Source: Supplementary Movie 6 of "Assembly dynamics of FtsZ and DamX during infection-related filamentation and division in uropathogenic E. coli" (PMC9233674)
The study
The authors infect cultured human bladder epithelial cells with the uropathogenic Escherichia coli strain UTI89, then expose them to flowing human urine for about 20 h. Some of the bacteria released from the bladder cells are very long filaments (defined as 8 µm or longer). The authors collect these, put them in fresh medium and follow their growth and fate by time-lapse microscopy.

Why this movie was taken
It follows a UTI89 filament collected after one round of infection and placed on an LB-agarose pad (rich medium; the stage chamber is described as set to 37 °C). It appears to be a single transmitted-light (bright-field) view, in grey, with no fluorescent marker shown. The text uses wild-type UTI89 and UTI89 carrying an sfGFP plasmid interchangeably; which one is filmed here is not stated. A clock is printed at top left, from 0 to 171 min, about 3 min per frame over 58 frames. Scale bar 10 µm.

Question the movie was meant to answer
What happens over time to a filament placed in rich medium after infection? Do its length, shape or integrity change, and if so when and where along it?

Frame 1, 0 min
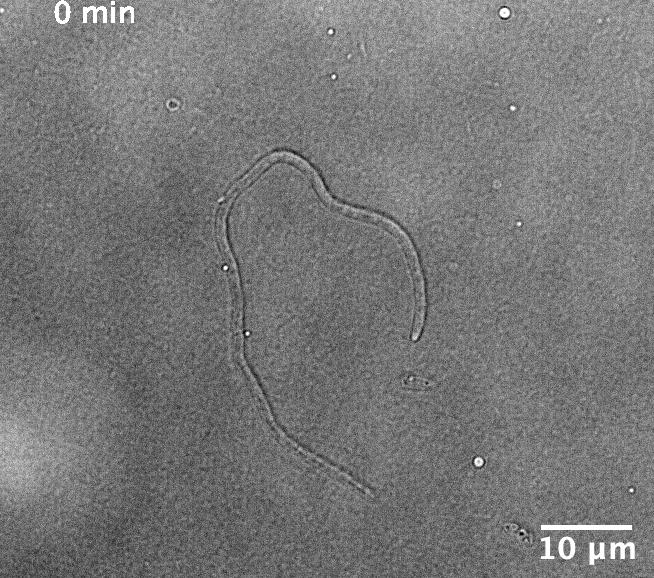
The subject is a UTI89 filament, a rod-shaped bacterium that has kept elongating without dividing. In E. coli, new peptidoglycan is inserted along the side wall while chromosomes replicate and segregate. Division normally follows when FtsZ assembles a ring between nucleoids and recruits the septum-building machinery, with the Min system and nucleoid occlusion keeping rings away from poles and DNA. When this step is blocked, one envelope can come to enclose many chromosome copies. SOS-induced SulA is the textbook blocker, but in an earlier flow-chamber infection UTI89 lacking sulA still formed filaments while UTI89 lacking damX did not [PMC4981707]; which block acted here cannot be seen. Rich medium now tests whether the filament resumes growth and division, stays filamentous or loses integrity, and where along its length that happens.

At 0 min the filament traces roughly 75 µm, with a left arm of nearly 50 µm and an opposite arm of about 30 µm, many times a normal 2–4 µm rod and well past the 8 µm definition. Its smooth bends show a flexible, apparently intact wall, and I see no clear constriction or septum, though bright-field could miss early rings. Small bright dots touch its left flank but lie outside its outline, so they are probably particles, not cell ends. The left arm's far end looks thinner and fainter, possibly from focus. A granular body about 4 µm long lies just beyond the opposite arm's tip, clearly separate from the filament. One image cannot establish whether either is alive or growing.

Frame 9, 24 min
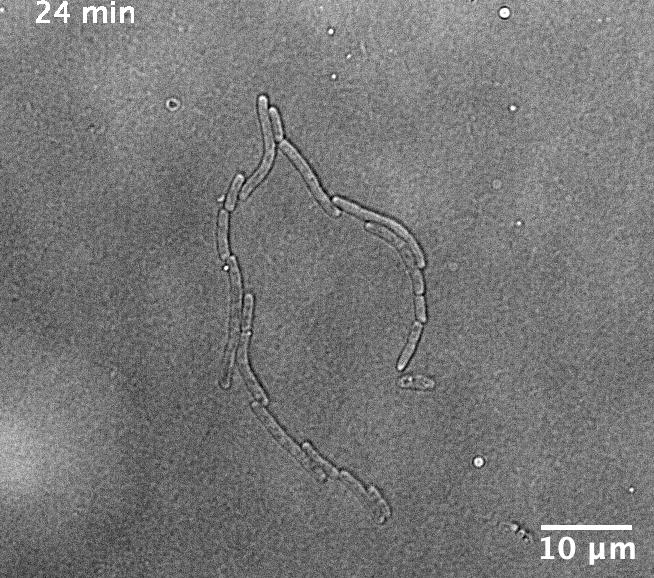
The filament is growing and dividing at many sites along its length, which shows that its division block is reversible. It is still nearly continuous at 3 min, but by 6 min the left arm has slipped apart about halfway along, and constrictions mark the apex and the opposite arm's shoulder. By 9 min all three sites have parted, as has the left arm's far tip, and a septum stands near the opposite tip. Parting this early suggests that some septa were already under construction at 0 min but too faint to see; in another filament of this study with labelled FtsZ (Supplementary Movie 7), several rings already sit along a contour without visible constriction. A second wave by 21–24 min leaves about 17 segments, from roughly 3 µm to about 14 µm long. FtsZ rings probably assembled between many segregated nucleoids, but sites matured asynchronously, so some daughters remain filamentous.

Summed cell length rises roughly 1.5-fold. As daughters elongate on the pad, new poles slide past one another, turning the smooth curve into a staggered chain. No lysis is evident.

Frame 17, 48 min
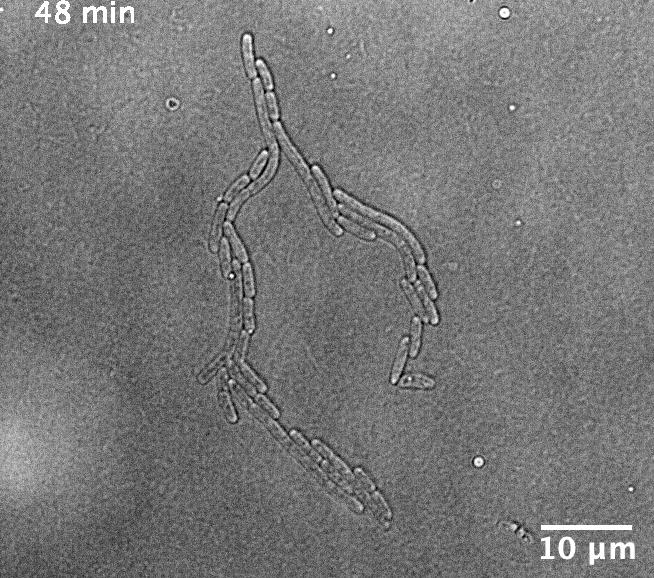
The lineage keeps growing, with total cell length up about 1.7-fold to roughly 200 µm, and its longest members now return to rod size mainly by cutting cells off near their ends. In the opposite arm, the outer filament has shed a rod of about 5 µm at its upper end by 33 min and sheds another from its lower end by 45–48 min. The filament between apex and shoulder sheds a rod of about 3 µm from its lower end by 39 min, while the inner filament beside them stays about 11 µm long. The apical filament releases a similar rod, and the left-arm filament fragments at its lower tip by 45 min. Segment number roughly doubles, to about 30. Work on other E. coli filaments suggests that Min oscillations split into several bands, permitting rings about one rod-length from a pole; that may be happening here.

New rods slide beside their sisters, and some splay outward, probably pushed by confined elongation. Short daughters also divide again, so the block is not inherited by them.

The granular cell of about 4 µm, which the opposite arm's tip has now reached, was already separate at 0 min, so it did not come from these divisions. It scarcely lengthens, suggesting arrest or death without visible lysis.

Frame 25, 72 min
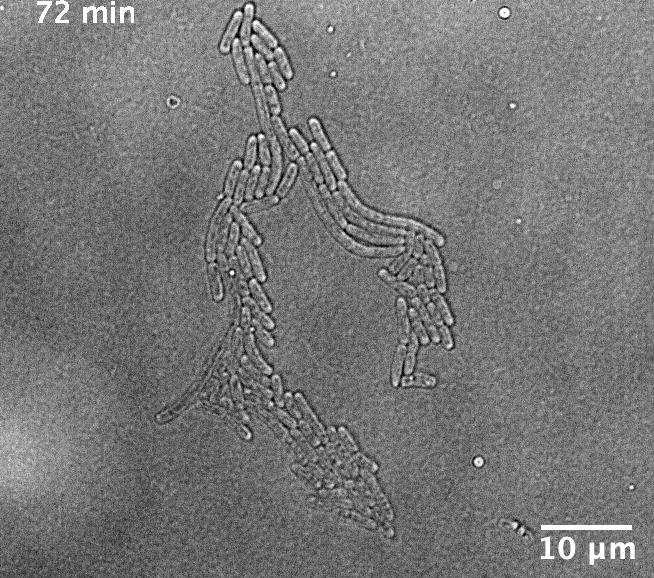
The lineage is now in fast, nearly exponential growth, doubling its area in about 25 min, and most of it has returned to ordinary rods. Cell number climbs from about 30 to roughly 100 (approximate where the lower left arm is crowded and poorly focused). Number rises faster than total growth, because stored filament length is still being cut into rods.

Division is no longer mainly near filament ends: the curved filament high in the left arm splits internally by 57 min, and one product swings into the gap between the arms and divides again by 72 min. In the opposite arm, the outer filament sheds another upper rod by 57 min and a lower one by 60 min, but it and an inner neighbour remain around 12 µm, so recovery is still uneven.

Growing cells now push sideways. Rods stack at the apex and fan out in the left arm, while the long neighbours slide together and bow, probably under compression against the rods below.

The granular tip cell still neither lengthens nor divides while adjacent rods do both, strengthening the case for arrest or death.

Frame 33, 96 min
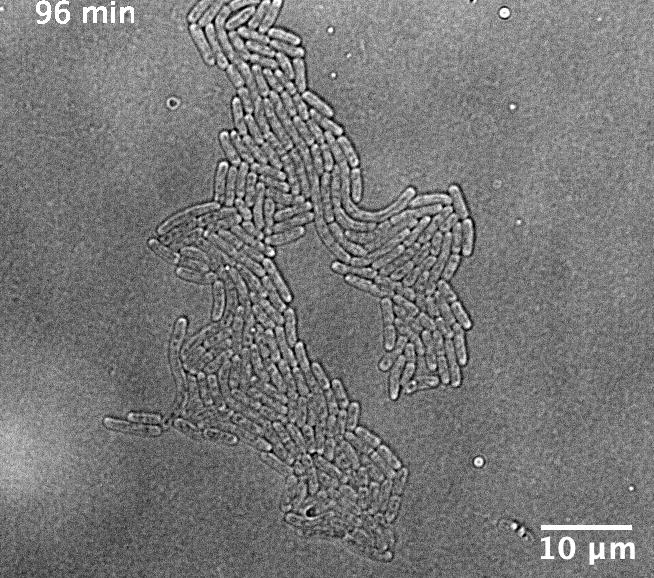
The lineage is turning from branching chains into a microcolony, with most cells now dividing at rod length: visible number roughly doubles again, to about 200 or more, a minimum because the apex has grown out of view. In the opposite arm, the outer filament sheds a rod from its lower end by 81 min and another by 90 min, yet a bent cell of about 10–12 µm remains. Elongation there keeps pace with end cutting, so recovery is slow but not blocked.

Growth now reshapes the group. Long cells bend more sharply against the fan of rods below, and the newest free end swings outward, consistent with release of compressive stress. Rods crowd into aligned patches that meet at steep angles below the apex.

The granular tip cell stays about 4 µm long, supporting arrest. A small dark, bright-rimmed spot appears in the blurred far tip of the left arm by 93 min. It may be a gap or the end of a tilted cell; lysis cannot be excluded.

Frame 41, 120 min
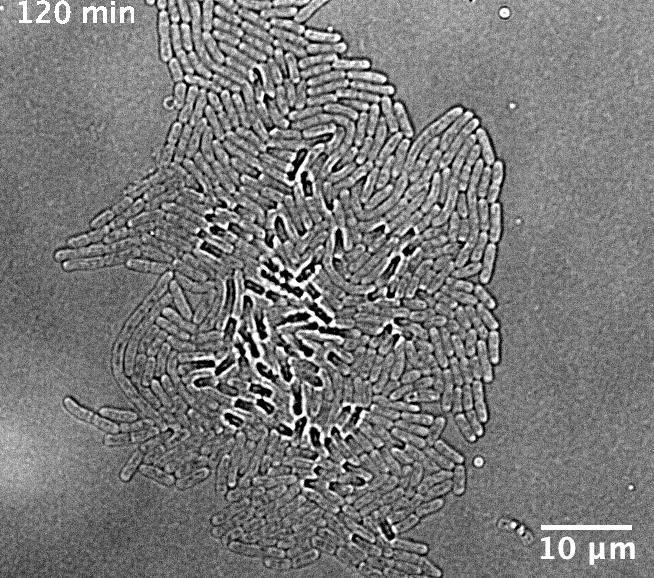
The colony is filling its own interior, and its centre is probably beginning to buckle from one layer into two. Visible area nearly doubles again, and the two arms meet by about 105 min and close the gap between them by 111 min. Interior rods can then no longer relieve growth pressure by sliding into free space.

Strongly dark, bright-rimmed rods or rod ends appear at 108 min in the left arm beside the closing gap and in its far tip. More follow by 111–114 min, also near the inner side of the opposite arm, then dozens at scattered sites across the interior by 117–120 min, while the margin stays a flat sheet. In other E. coli colonies under agarose, compression pushes cells out of plane near the colony's centre and a second layer forms there [PMC4208374]; overlap or defocus could darken such rods here. Mass lysis is less likely because the dark cells keep rod outlines, but bright-field cannot prove viability.

The dark spot seen in the far tip at 96 min is gone by 102 min. Its dark core and bright rim resembled these rod ends, so it was probably an early, reversible tilt, not lysis. The granular cell, still about 4 µm, is now enclosed by growing neighbours. Whether long filaments persist inside is hard to trace.

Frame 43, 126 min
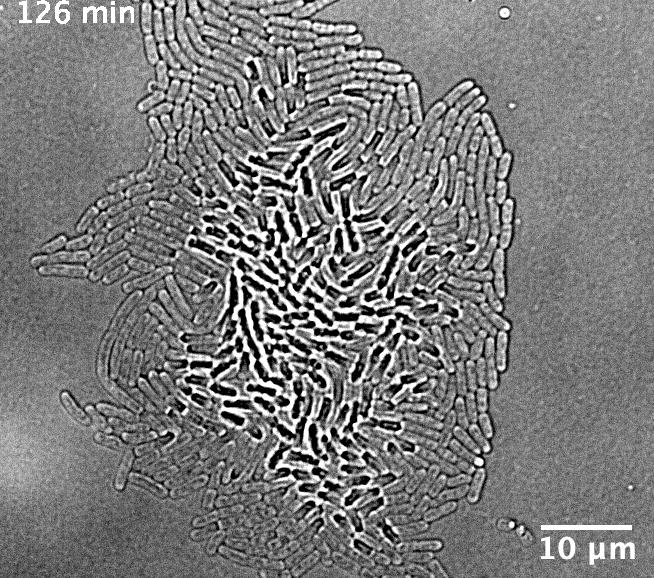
The colony's centre is converting rapidly from a single flat layer to what is probably a stacked or tilted one. The scattered dark groups at 120 min widen and join by 123 min, and by 126 min they form a nearly continuous domain about 26 µm wide and 40 µm long. Dark cells and their area increase about 2.5-fold in 6 min, while growth alone would add less than a fifth, so existing neighbours must be changing state. Many rods darken first at one end, which fits one pole being lifted or overlapped before the rest follows.

Most dark cells still look elongated rather than round, favouring shallow tilt or a flat second layer over rods standing upright. Once some rods lift the agarose, neighbours can probably slip out of plane more easily, which would explain the outward spread. Synchronous death remains possible but less likely.

The outer sheet stays flat and advances roughly 1–3 µm, presumably because marginal cells can still relieve pressure sideways.

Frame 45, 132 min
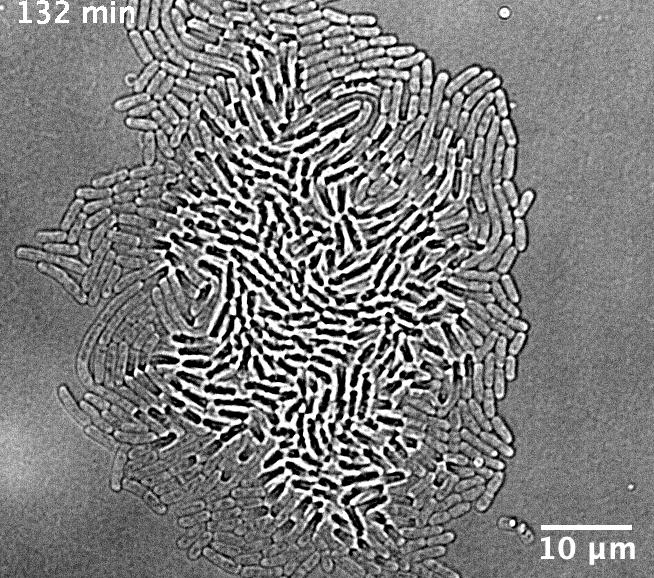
The raised domain is still spreading through the colony, and inward from its edge almost every gap is now filled in. The dark region widens from about 26 to 34 µm and lengthens from about 42 to 54 µm by 132 min. It extends toward the apex, where isolated dark rods at 126 min become a continuous patch joined to the centre. Rods mostly convert beside dark neighbours, supporting local spread of out-of-plane displacement.

Two aligned groups, a wedge on the left side and a whorl at upper right, stay partly pale. Packing or local pressure probably affects how readily rods lift.

Dark rods keep intact outlines and I see no ghosts, which argues against mass lysis. However, they largely tile side by side with few crossing outlines, so a domed, defocused sheet is as plausible as a stacked layer.

Marginal growth continues at roughly 1–2 µm in 6 min: the upper-right notch becomes shallow, cells enclose a stationary bright particle at the lower-right edge, and one rod splays outward.

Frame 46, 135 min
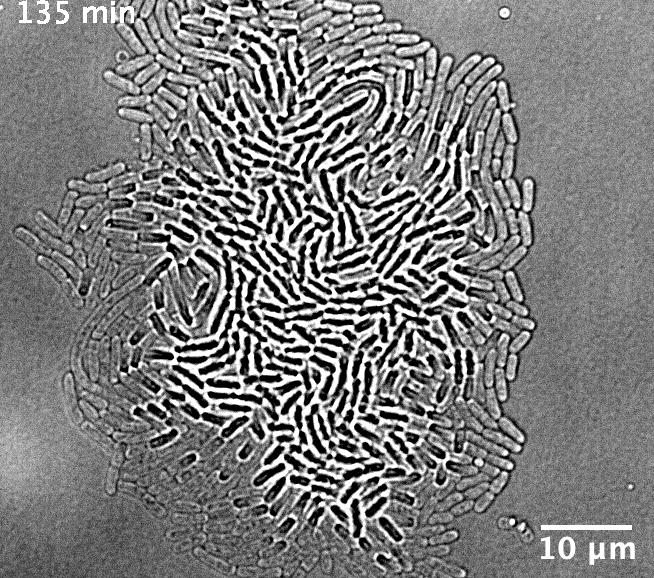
The raised domain is still spreading, fastest into the left shoulder, where rods that were pale at 132 min darken across about 3–5 µm in 3 min. That is far more than growth can supply, since recent doubling of roughly 24 min predicts only about 10% more cell mass, so existing rods must be changing height or tilt.

Central rods largely keep their neighbours and orientation while pale pockets between them darken, and few outlines cross. This favours a domed or tilted sheet over the stacked layer I first proposed, although hidden lower cells remain possible and a slight focus shift may exaggerate the contrast.

The left whorl darkens around its rim but keeps a pale core, and a few rods in the upper-right pale group convert. Tight alignment there probably still resists lifting. Scattered one-ended dark rods in the lower-left sheet suggest that tilting also begins ahead of the main front.

The upper margin advances about 1 µm, and no lysis is evident.

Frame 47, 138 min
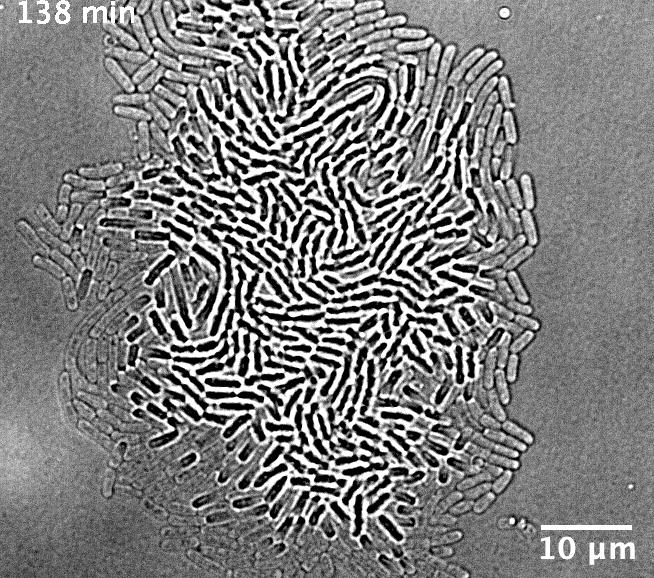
The colony is still shifting rods out of plane, but over these 3 min the raised domain mainly fills in and widens modestly instead of surging outward. The largest gains are on the right: rods in the upper-right pale group darken individually or from one end, and more join along the right flank and around the shrinking lower-right pale pocket. Such resistant groups probably yield as continued growth raises pressure around them, although the left whorl still keeps its pale core.

In the centre, most rods keep their neighbours and orientation, again favouring a domed or tilted sheet over wholesale restacking. A pale rod and a small triangular gap persist among dark neighbours, so height or tilt probably varies from cell to cell. A rod in the far-left marginal group also darkens, well ahead of the main front.

Marginal rods remain mostly flat and move outward by about 0.5–1 µm, showing continued growth, and I see no clear lysis.

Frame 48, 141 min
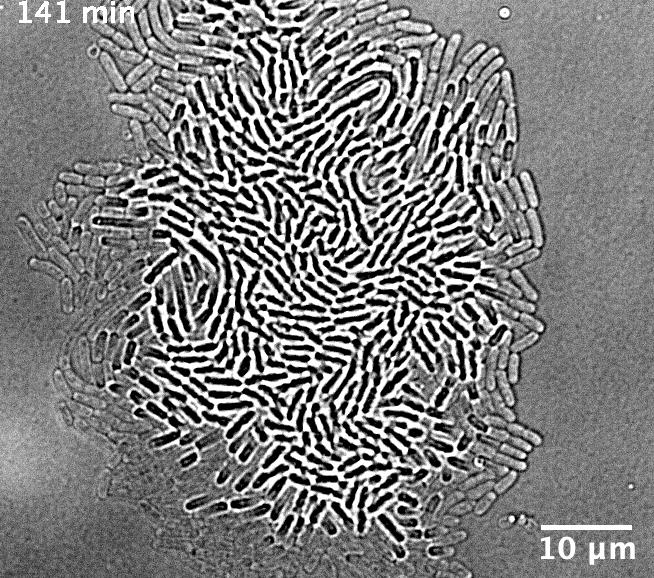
The colony is still forcing rods out of plane, and growth is now also rearranging its interior. Near the centre, neighbouring rods turn and separate into a tight whorl of short, differently angled cells, so packing there is less fixed than I suggested at 138 min. Insertion of elongating and dividing cells probably rotates neighbours that have no free space. Rods being replaced by others from a hidden layer cannot be excluded.

Resistant pockets keep yielding: the pale central rod is no longer distinguishable, the triangular gap shrinks, and more rods darken in the upper-right group and left whorl. Pale remnants persist in both and in the lower-right pocket. On the left flank, several more rods darken just outside the main front.

The far-left marginal rod that had darkened no longer stands out, so that change was probably reversible tilt or focus, not early spread of the dome. Right and left margins advance roughly 0.5–1 µm, and I see no clear lysis.

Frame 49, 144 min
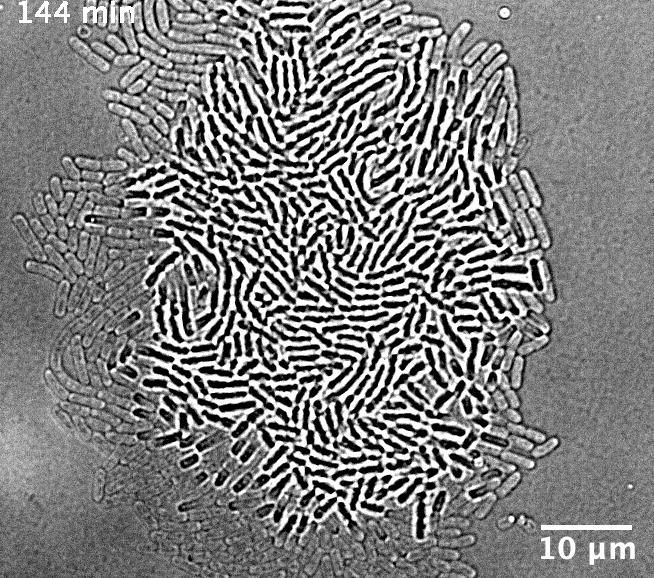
The colony's raised domain has now nearly reached its right edge, where a small bundle of rods darkens to within about one cell width of the margin. Cells near the edge can therefore be displaced too, so sideways escape no longer fully protects them, probably because aligned neighbours transmit pressure outward. The lower-right pale pocket is almost entirely converted and the upper-right group darkens further, while the left whorl and a hooked group at upper right keep pale remnants.

The interior reshuffles more in these 3 min than in the two intervals before, with many profiles shorter or differently angled. In the left-centre, oblique rods give way to a small cluster of short, rounded profiles with bright spots between them, where some rods may be tipping steeply or overlapping.

Several left-flank and lower-left rods that were dark at 141 min are paler again, so displacement there is reversible. Marginal cells still advance about 0.5–2 µm, showing continued growth without evident lysis.

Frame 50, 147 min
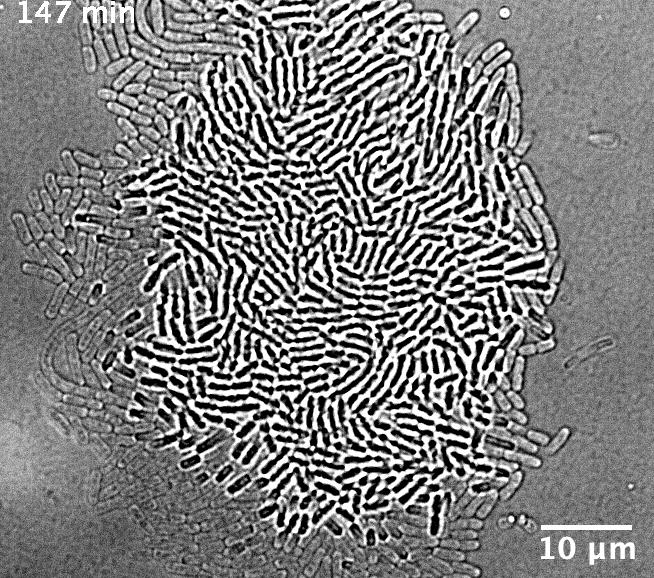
The colony is now converting its last resistant pockets and reorganising packing on its right side. The hooked upper-right group and the left whorl darken further, leaving only small pale remnants. Toward the lower right, rods framing a pale gap turn into a more upright, parallel row with one rod lying across it, and just inside the right flank several rods come to point toward a common spot. Such reorientation fits elongating, dividing cells pushing confined neighbours.

The right-edge bundle drives outward about 1–2 µm. The dark rod that capped it crosswise is no longer distinguishable, so it was probably pushed aside or flattened. The left flank barely changes, and I see no clear lysis.

A rod of about 3 µm and an end-to-end pair of about 6 µm appear in open space beyond the right margin, previously empty. Growth cannot place them there within 3 min; they probably swam or drifted in through a liquid film. Whether they came from this colony cannot be told.

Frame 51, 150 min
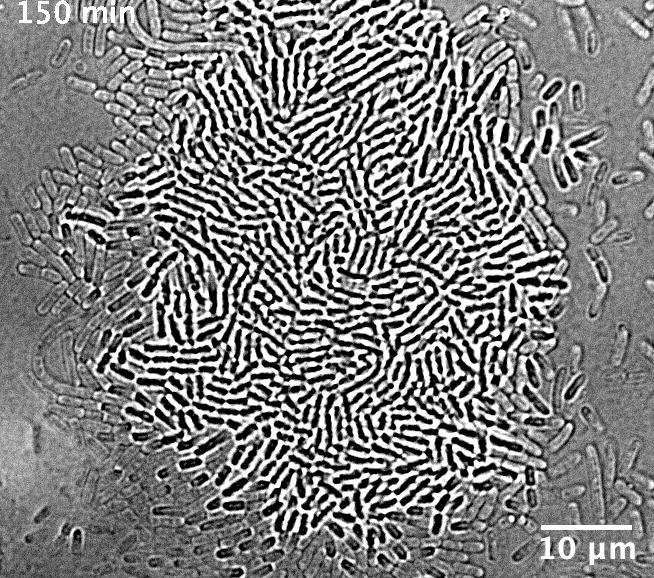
The space around the colony is being populated by loose cells: the three-cell trickle at 147 min becomes roughly 30–50 separate rods, mostly beyond the right margin, with a few at upper left and lower left. Growth and division of three rods cannot produce this in 3 min, so these cells must have moved in. The single rod and end-to-end pair are no longer at their earlier positions, which fits mobility. Swimming or flow through a liquid film is plausible, perhaps where the dome has parted agarose from glass. Flagella cannot be seen, and the source could be this colony or others out of view.

Most arrivals are rod length, but one at lower right is about 6–7 µm. Some near the upper-right margin look dark, so they probably lie at another height or tilt.

The colony stays cohesive without evident lysis. Dark rods now reach its right edge, while the left whorl shows paler, blurred profiles again, so its conversion at 147 min was not stable.

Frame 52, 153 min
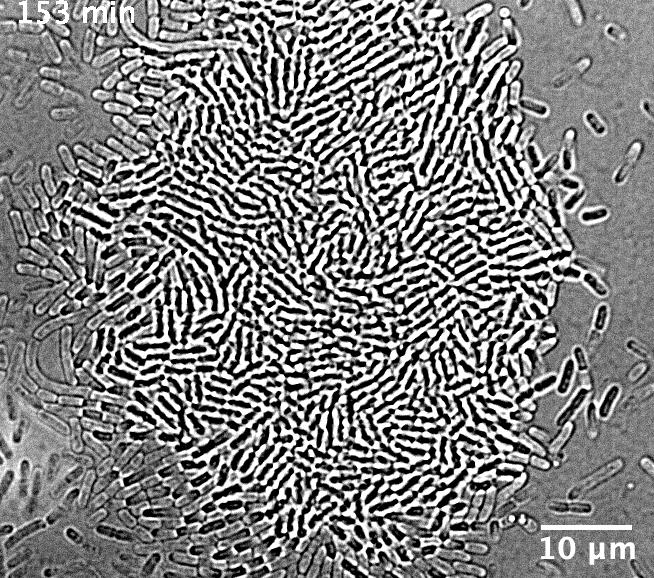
The loose cells are moving freely around the colony, and they now reach its left side as well. Almost none of the right-hand rods keep their 150 min positions, and their number falls somewhat. New rods appear beside the upper-left and left margins, and more show clearly in the lower-left corner. Because the rods point in many directions, one uniform current is less likely than swimming or irregular drift, though 3 min sampling cannot separate these.

Several rods now touch the right margin, including a short end-to-end chain at its most protruding point. They may be docking there or leaving the colony; no detachment is seen directly.

The colony remains cohesive and its margin barely moves. Rods in the lower-left sheet are sharper and darker, from tilt, height or focus. Central profiles look shorter and more broken up, fitting further tilt or overlap without clear lysis. A curved cell of roughly 12 µm or more persists at upper left, so recovery to rod length may be incomplete, unless it is an undivided-looking chain.

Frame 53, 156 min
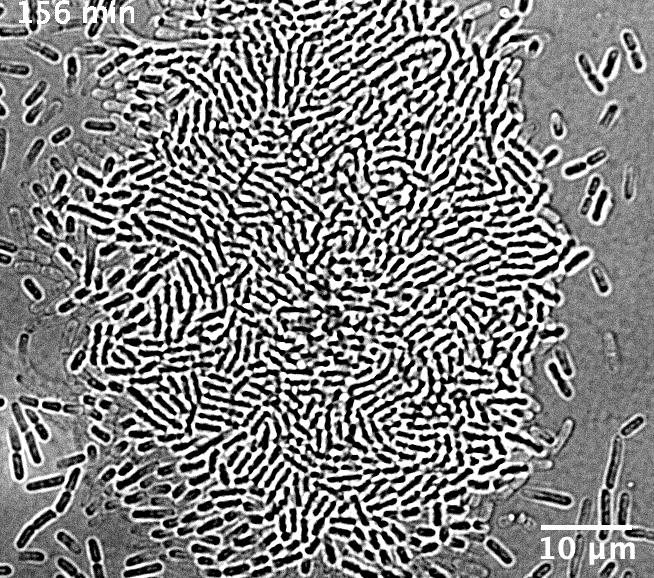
The colony's left and lower-left fringe is loosening, which now looks like one source of the loose cells. At 153 min pale, flat rods formed this margin. By 156 min many are replaced by sharp, dark rods at new angles, with only faint outlines between them, and the curved row at the far left has thinned to a broken arc. The faint outlines could be defocused lower cells or imprints left in the agarose. Liquid spreading beneath a lifted pad probably frees rods that agarose had pinned. Flat cells on the right margin and nearby debris keep their sharp, pale look, so a field-wide focus shift does not explain the darkening, although a local change in pad height may contribute.

Dozens of separate rods now lie beyond the left side, too many for growth, and end-to-end chains appear at lower left and lower right. Right-hand rods have changed places again, and the chain at the protruding point has separated or been replaced.

The interior stays cohesive, but its centre breaks into small, overlapping profiles, strengthening the case for local stacking or steep tilt. The long curved cell at upper left is no longer traceable, so its fate is unknown. No clear lysis is evident.

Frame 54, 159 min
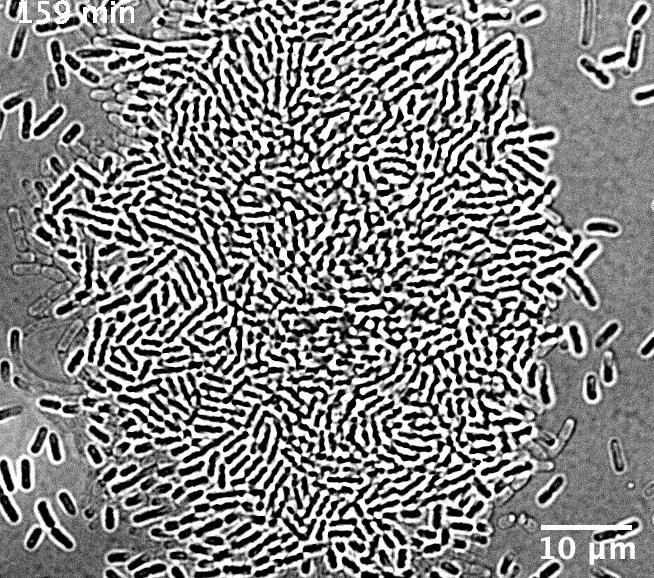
The colony's interior is still losing its single-layer order, while the cells around it sort into a pinned group and a mobile one. Right of centre, ranks of parallel rods seen at 156 min break into shorter, beaded and differently angled profiles, and this disordered zone extends toward the right flank. Growth cannot change so many profiles in 3 min, so stacking or steep tilt is probably spreading, although overlapping optics blur individual outlines.

At the edge, several pale profiles along the left fringe and right margin hold their positions, while nearly all sharp, dark loose rods change place. This fits pale cells, or imprints, held against the agarose while others move in liquid. On the upper-right flank, dark rods now splay outward into open space, suggesting that loosening has begun there too.

The end-to-end chains at lower left and lower right are gone, whether drifted or separated. Loose-cell number changes little, and no clear lysis is evident.

